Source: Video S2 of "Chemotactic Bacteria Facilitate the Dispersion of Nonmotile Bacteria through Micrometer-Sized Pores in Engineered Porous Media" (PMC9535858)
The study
The authors mix nonmotile, pollutant-degrading soil bacteria with a swimming, chemotactic bacterium, Pseudomonas putida G7, and test whether the swimmer affects how the nonmotile cells disperse in open liquid and through micrometer-sized pores and channels.

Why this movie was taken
It is part of the cell-tracking work in bulk suspension, without pores; no chemoeffector is mentioned for these suspensions. From the file order it should show Sphingobium sp. D4, which has no swimming motility of its own, mixed with P. putida G7 (1:1 in the tracking experiments); the companion video uses Mycobacterium gilvum VM552. The Sphingobium cells were stained with acridine orange and filmed under fluorescent light to tell them from P. putida G7, which was not stained. The colour marks cell identity, not activity. Single panel; the black bands above and below are padding. No clock or scale bar is printed. The methods give 35 frames per second and 0.173 µm pixels for tracking videos, but it is unsure whether these apply to this file.

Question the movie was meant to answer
How do the stained nonmotile cells move in liquid when motile P. putida G7 cells are present?

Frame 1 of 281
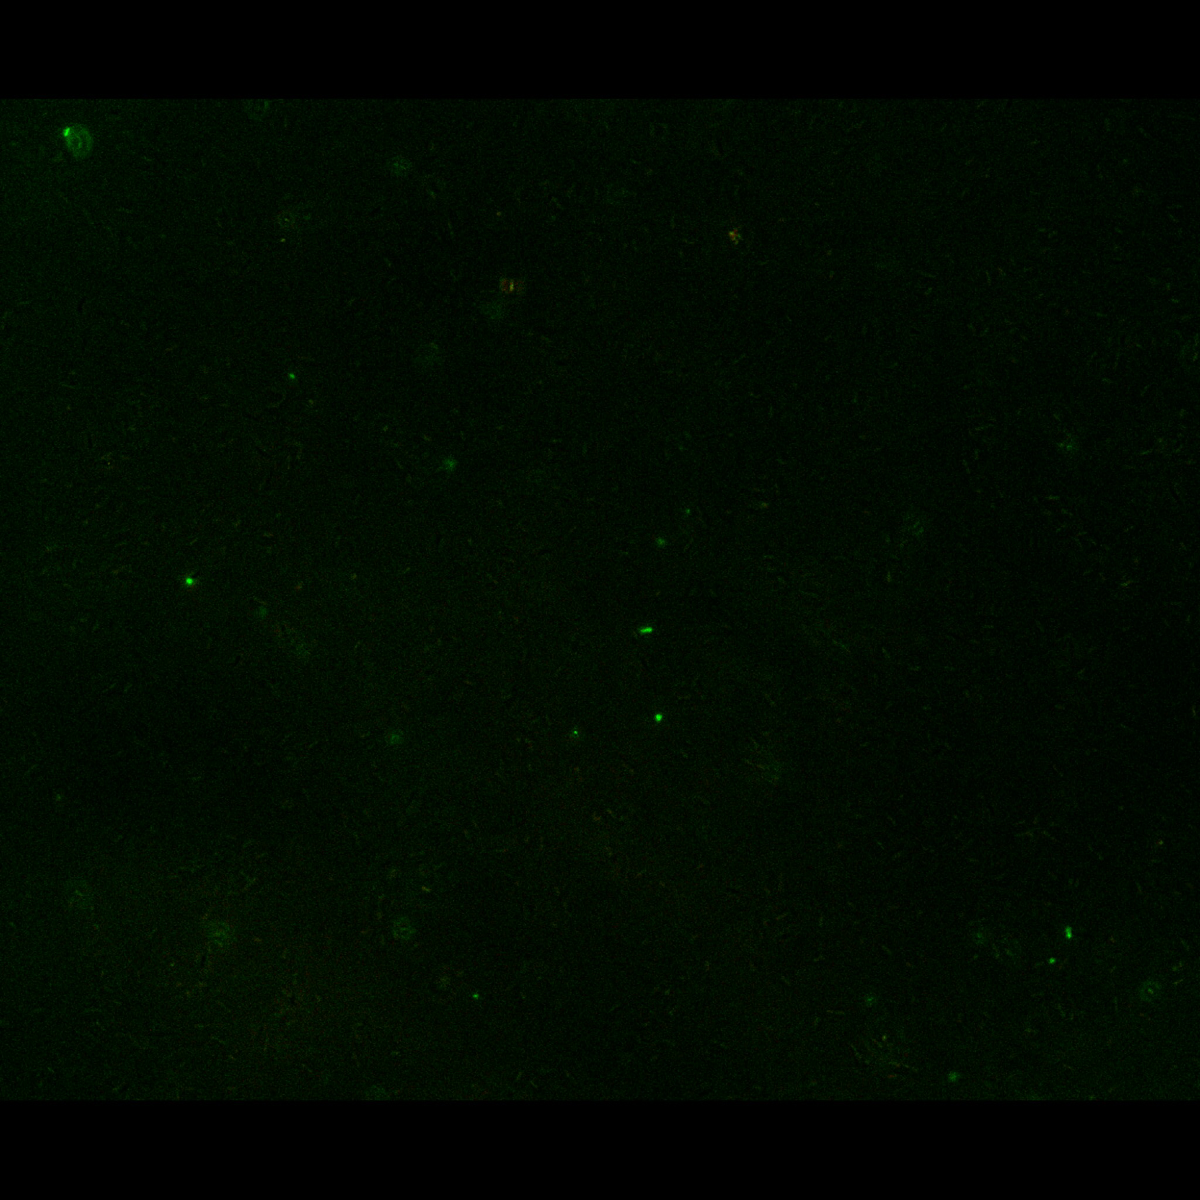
The system is a mixed bacterial suspension in which Sphingobium sp. D4 has no swimming motility of its own, so its cells can travel only by Brownian motion, settling, or being carried by moving fluid or neighbours. Pseudomonas putida G7 supplies the activity: it swims by rotating a tuft of flagella at one cell pole. In other suspensions, swimmers stir the liquid around them and bump into passive particles, so those particles spread faster than thermal motion allows. The movie probes whether Sphingobium gains mobility this way, without pores or an added attractant to direct the swimmers.

At this moment the acridine orange-labelled Sphingobium cells, whose nucleic acids bind the dye, are sparse and mostly single. A few sharp cells appear as short rods or compact spots, probably rods seen from different angles, while others blur into halos and rings because they lie at other depths, as expected for cells suspended through the liquid. One elongated, two-part cell toward the lower right could be dividing or a touching pair. Many faint, short dashes between them are probably unstained P. putida, though the frame cannot confirm this. No large aggregates are evident, and a single frame cannot yet show who is moving.

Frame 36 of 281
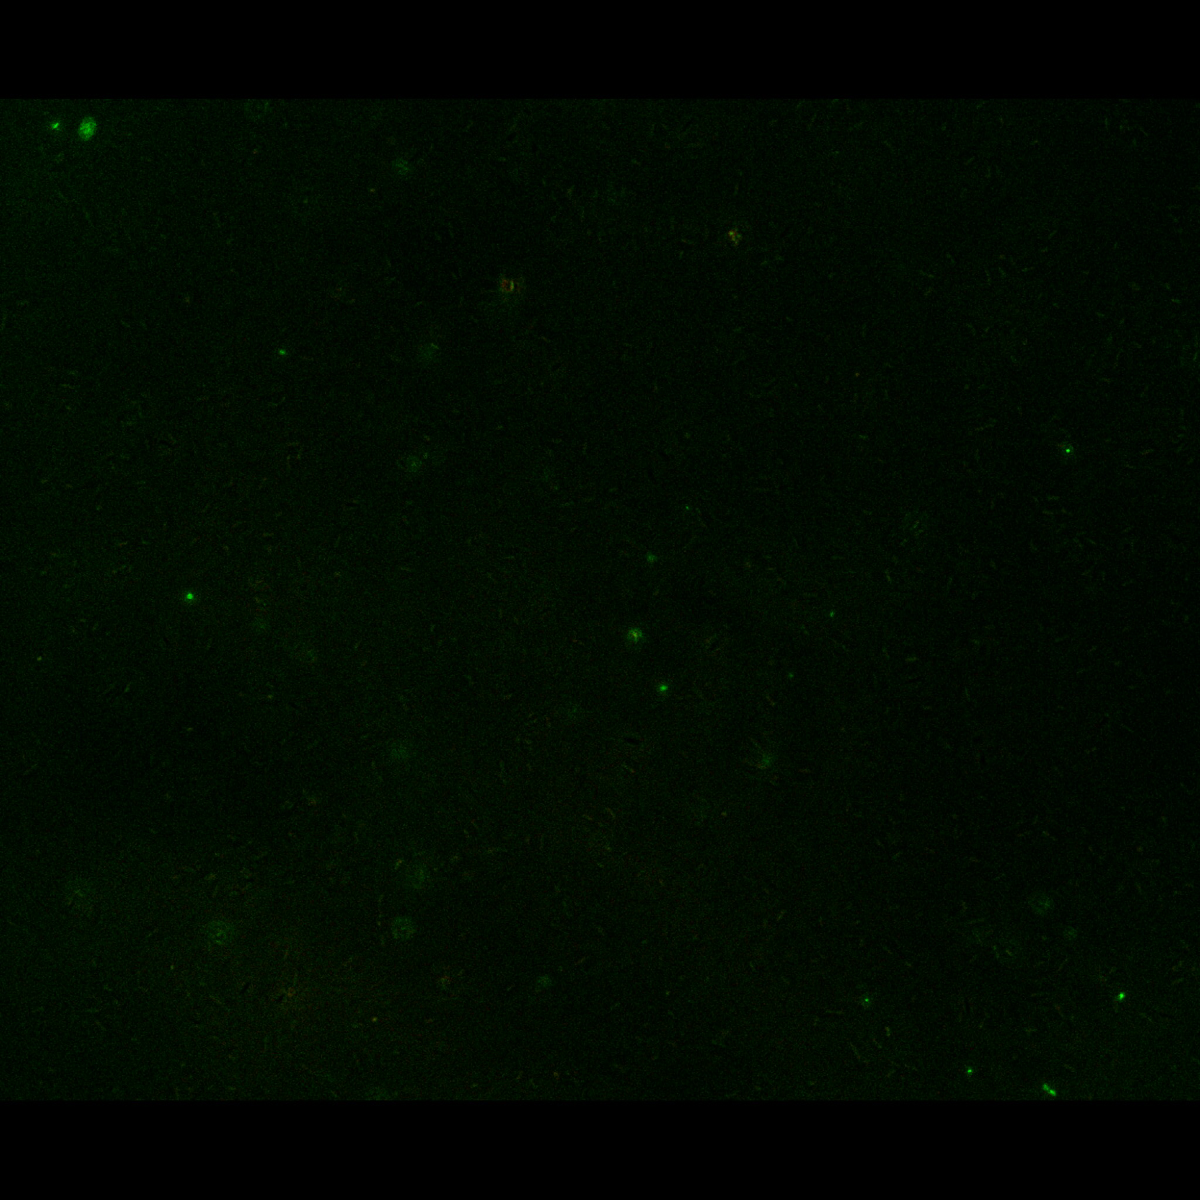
The two populations now separate by how they move. Most of the faint short rods stay exactly where they were, so they are probably bacteria lying attached on the chamber wall. A few similar faint bodies instead dart straight through the suspension, as swimming P. putida would: one at lower left covers more than a body length per frame for about ten frames. Their signal differs from the dye-labelled cells, which favours unstained P. putida for both the stuck and the swimming bodies.

The Sphingobium cells move far more slowly and in several directions. Most sharp cells shift by about one to three body lengths: one left of centre sinks down the field, another near the centre climbs steadily, its neighbour drifts the opposite way, and a cell at lower right slides left. Stage drift cannot explain this because the stuck rods and several halos stay put, and one uniform current fits poorly. The smooth, persistent paths suggest local currents more than isolated collisions; no swimmer can be matched to a displaced cell, and convection remains possible.

The cells also turn and move in depth: the central rod tilts and blurs, while a blurred cell near the right edge sharpens. The closely placed two at top left separate, so they were not firmly attached.

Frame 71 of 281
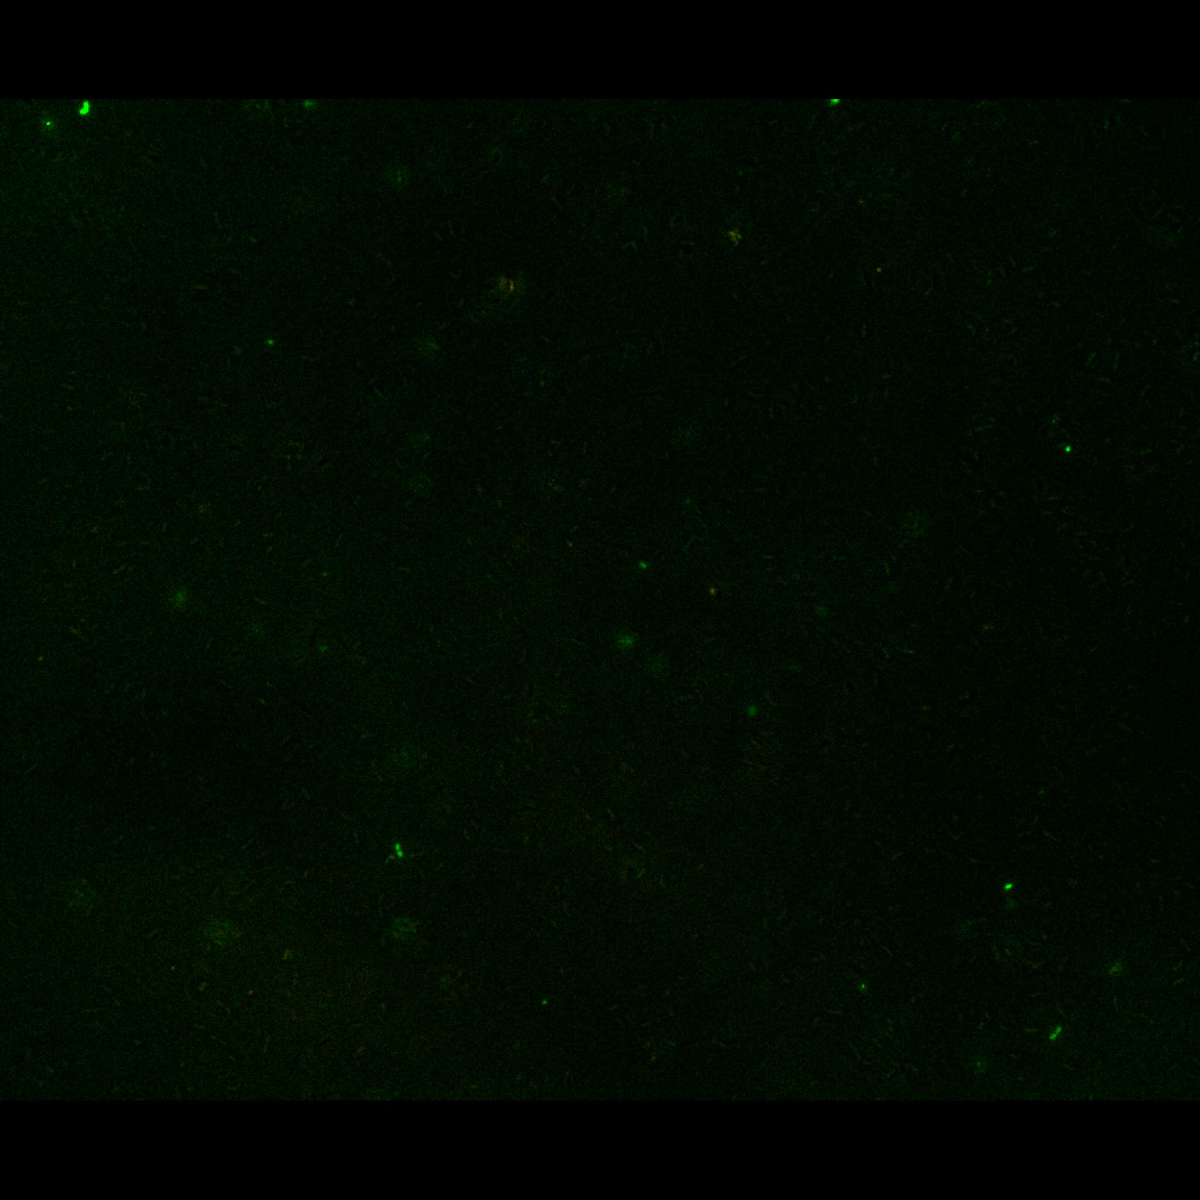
Sphingobium cells are still being carried through the liquid, but unevenly. Toward the lower right, a two-part cell rises about three body lengths, a single cell nearby rises less, another farther from the corner slides left and up, and one close to the two-part cell barely moves. A cell nearer the middle sinks. A shared drift may contribute, but alone it cannot explain these differences; shear between depths could. Pace changes too: a cell right of centre creeps upward, covers most of its climb within about a dozen frames, then nearly stops.

The rising two-part cell blurs and reappears tilted the other way, its halves still together, which favours a dividing cell or attached pair tumbling passively. From about frame 52 to 61 a dark rod, probably an unstained P. putida, slides along this pair's flank and leaves behind it. That is a close pass, but the pair was already rising and turning before it arrived, so the pass did not start the movement. Other faint swimmers cross the field at many times the labelled cells' speed.

Another doublet left of centre emerges from a halo, looks compact, then shows two parts as it turns. Some halos have not moved at all, so they may be stuck cells or debris rather than suspended cells.

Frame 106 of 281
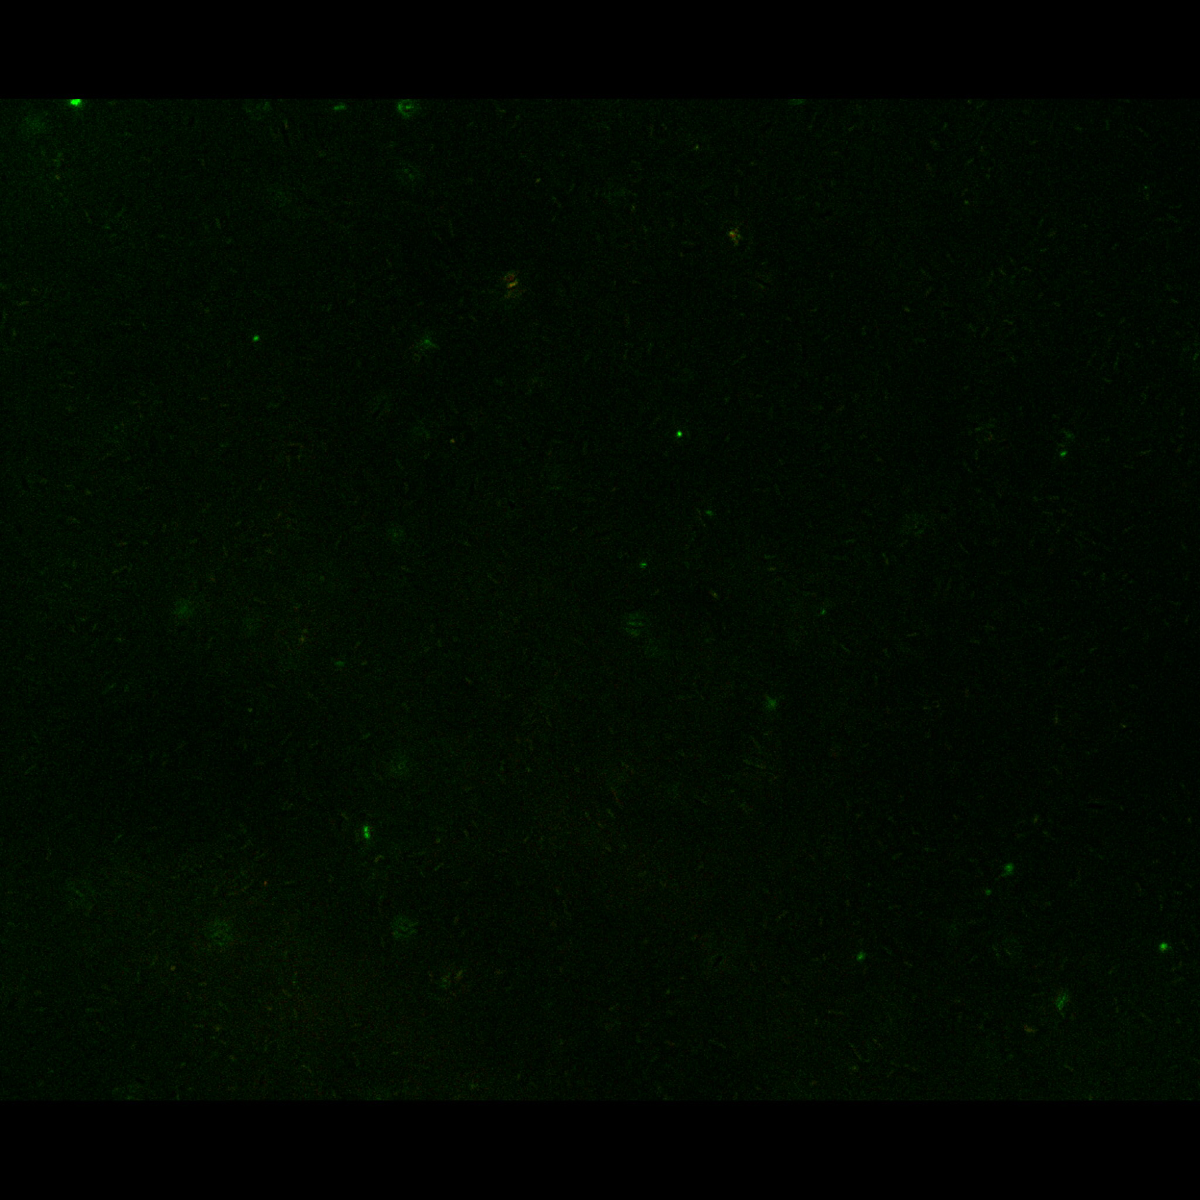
The lower-right Sphingobium cells now share a flow: the two-part cell and its neighbours all rise, while one near the right edge also moves right by several body lengths at a steady pace. Elsewhere the left-hand doublet moves up and left, a blurred cell right of centre moves right, and a sharp cell near the centre hardly moves. Flow that differs by place or depth fits better than Brownian motion, which should make each cell jitter independently.

A single P. putida disturbs liquid mainly within a few body lengths and only while passing, so such steady, shared drift probably needs many swimmers or background convection. This strengthens the convection alternative. Faint, fast swimmers still cross the field, but none is seen pushing a labelled cell.

Cells also cross depths: one above the centre sharpens from a halo almost in place, while the rising two-part cell blurs. The left doublet travels and turns with both halves together, supporting a dividing cell or attached pair. A body fixed above the centre, whose signal is unlike the dye-labelled cells, swings from upright to slanted within about a dozen frames (roughly 76 to 88) without leaving its spot, as something pivoting on an anchor would.

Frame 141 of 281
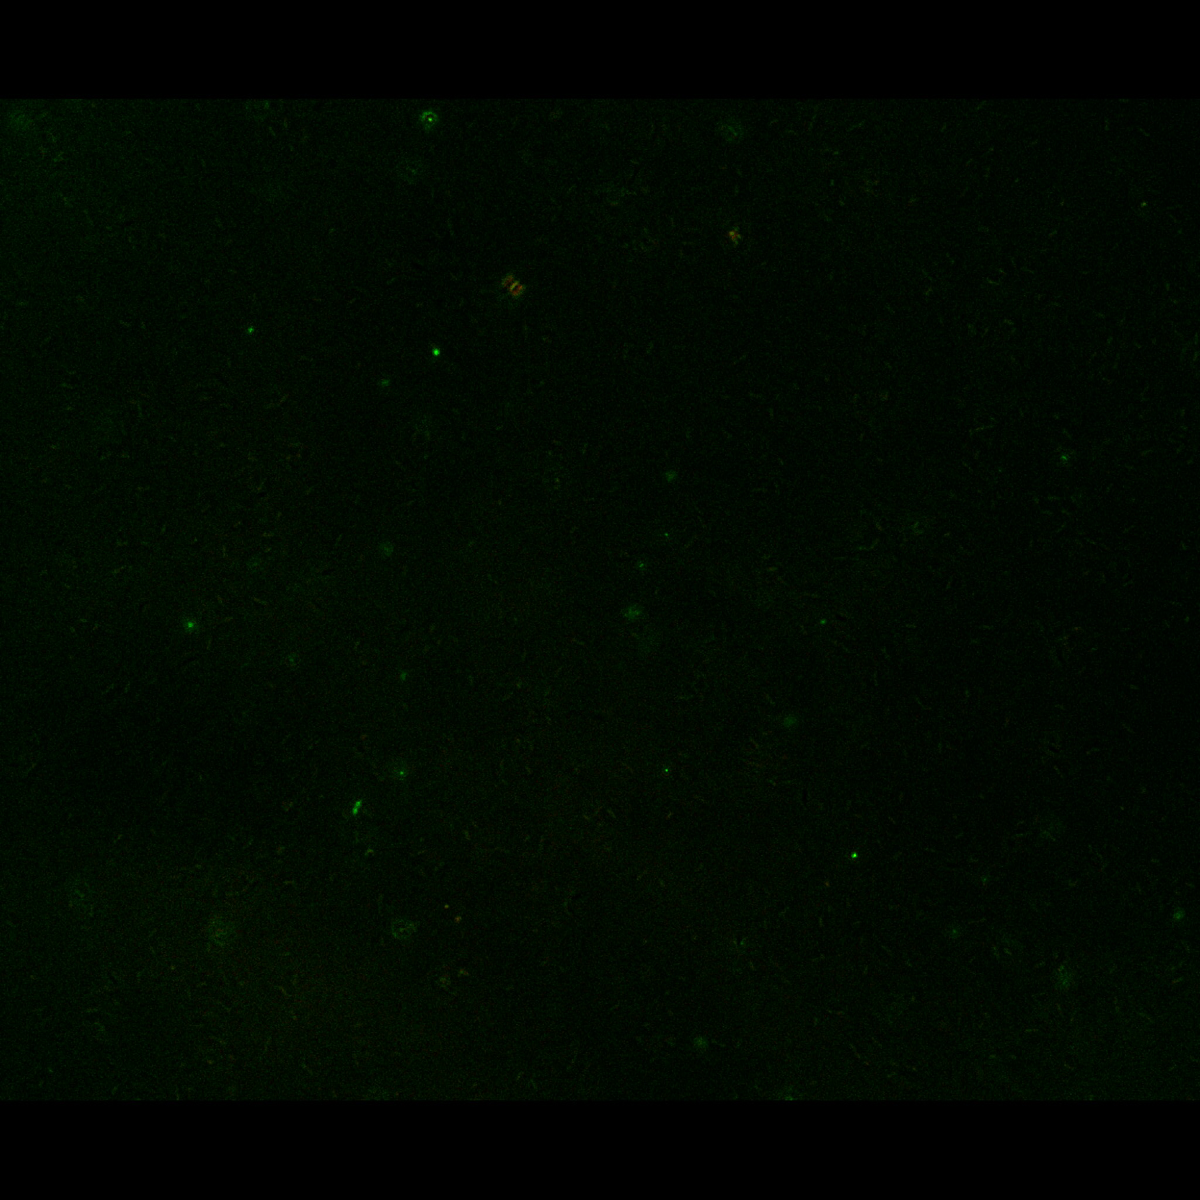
Sphingobium cells are still being carried passively, but individual paths now change pace, which steady convection alone explains less well. At lower right the shared rise continues. One apparently continuous track climbs many body lengths and slows near its end, while cells closer to the right edge drift up and right and blur. Two cells above the centre instead sink, one beside them barely moves, and a blurred one just below dips and then climbs. Left of centre, a faint cell runs right and almost stops. Passing P. putida could cause such unsteady pushes, although shear between depths or a shifting background current remains possible.

The left doublet rises while turning through a compact, probably end-on view before both parts reappear, as a joined pair tumbling in liquid would.

A halo just above that doublet sharpens nearly in place, so little sideways movement need not mean a cell is stuck; other halos stay fixed. No individual swimmer is seen pushing a cell.

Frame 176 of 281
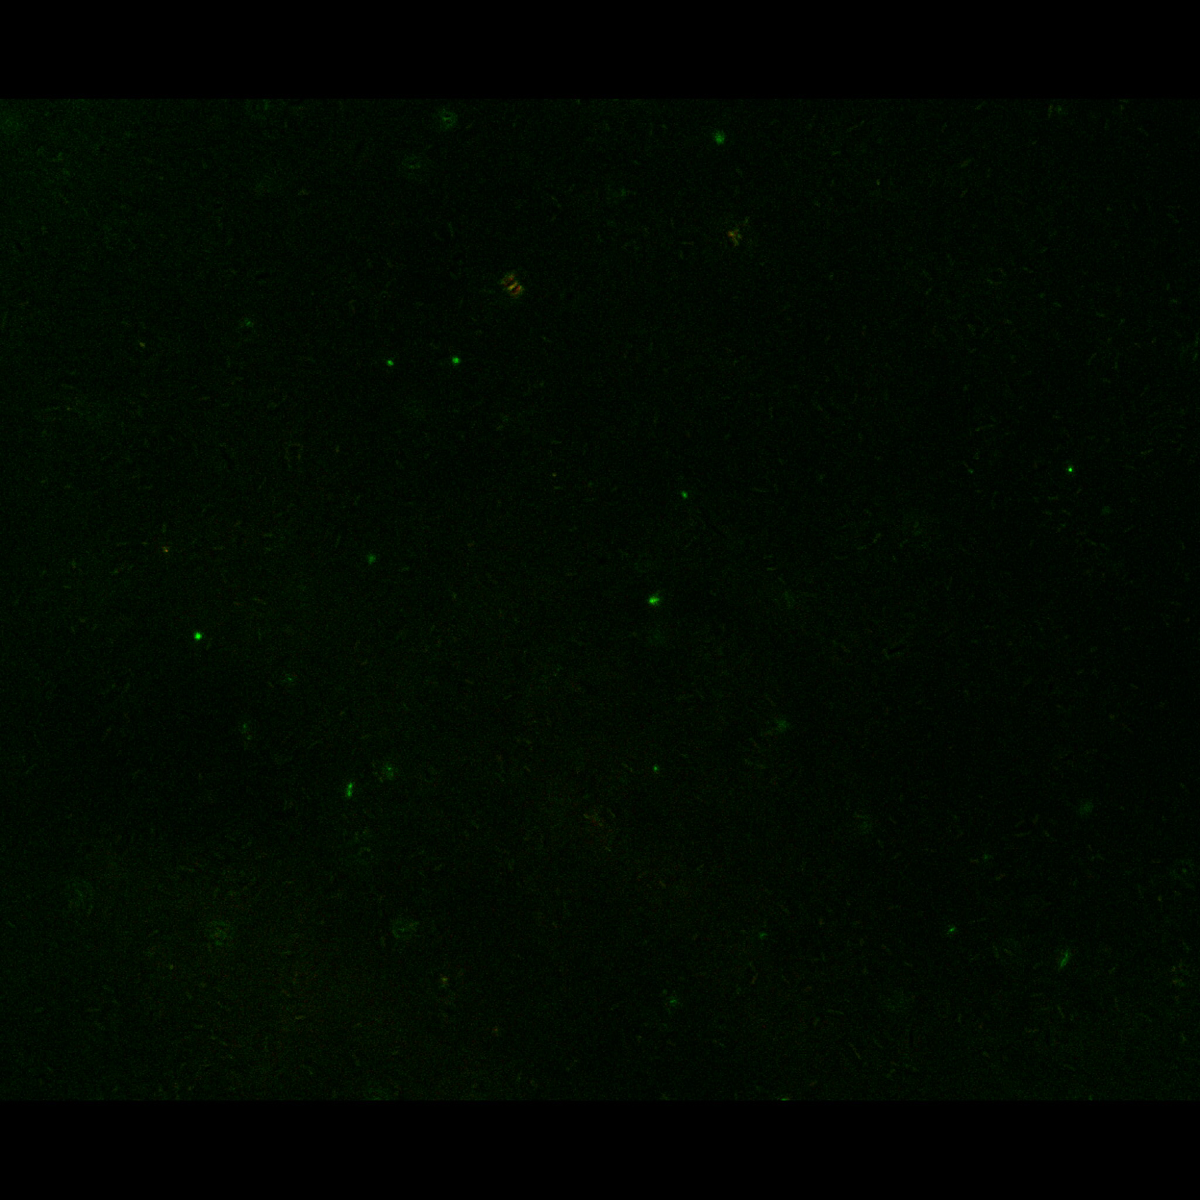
The Sphingobium cells keep being carried, with regions still differing in direction: lower-right cells rise, by up to a few body lengths near the edge, one at lower middle goes up and left, and several toward the upper left and centre ease down and right. That regional pattern suits a slow, large-scale flow, though cells within a region agree only loosely. Two close neighbours at upper left part ways, one moving right and down while the other edges up. Local stirring by P. putida could do this, but so could shear between their depths or thermal jitter.

Movement through depth is clearer now. A cell above the left doublet sharpens from a halo and blurs again while sinking about two body lengths, so it probably crossed the focal plane. The central blurred cell resolves into a long rod, then looks compact as it tilts; flow or rotational Brownian motion could turn it. Such crossings hide part of each cell's travel. The left doublet turns intact. Faint P. putida-like swimmers cross elsewhere at several times the labelled cells' speed, but no push on a labelled cell is resolved.

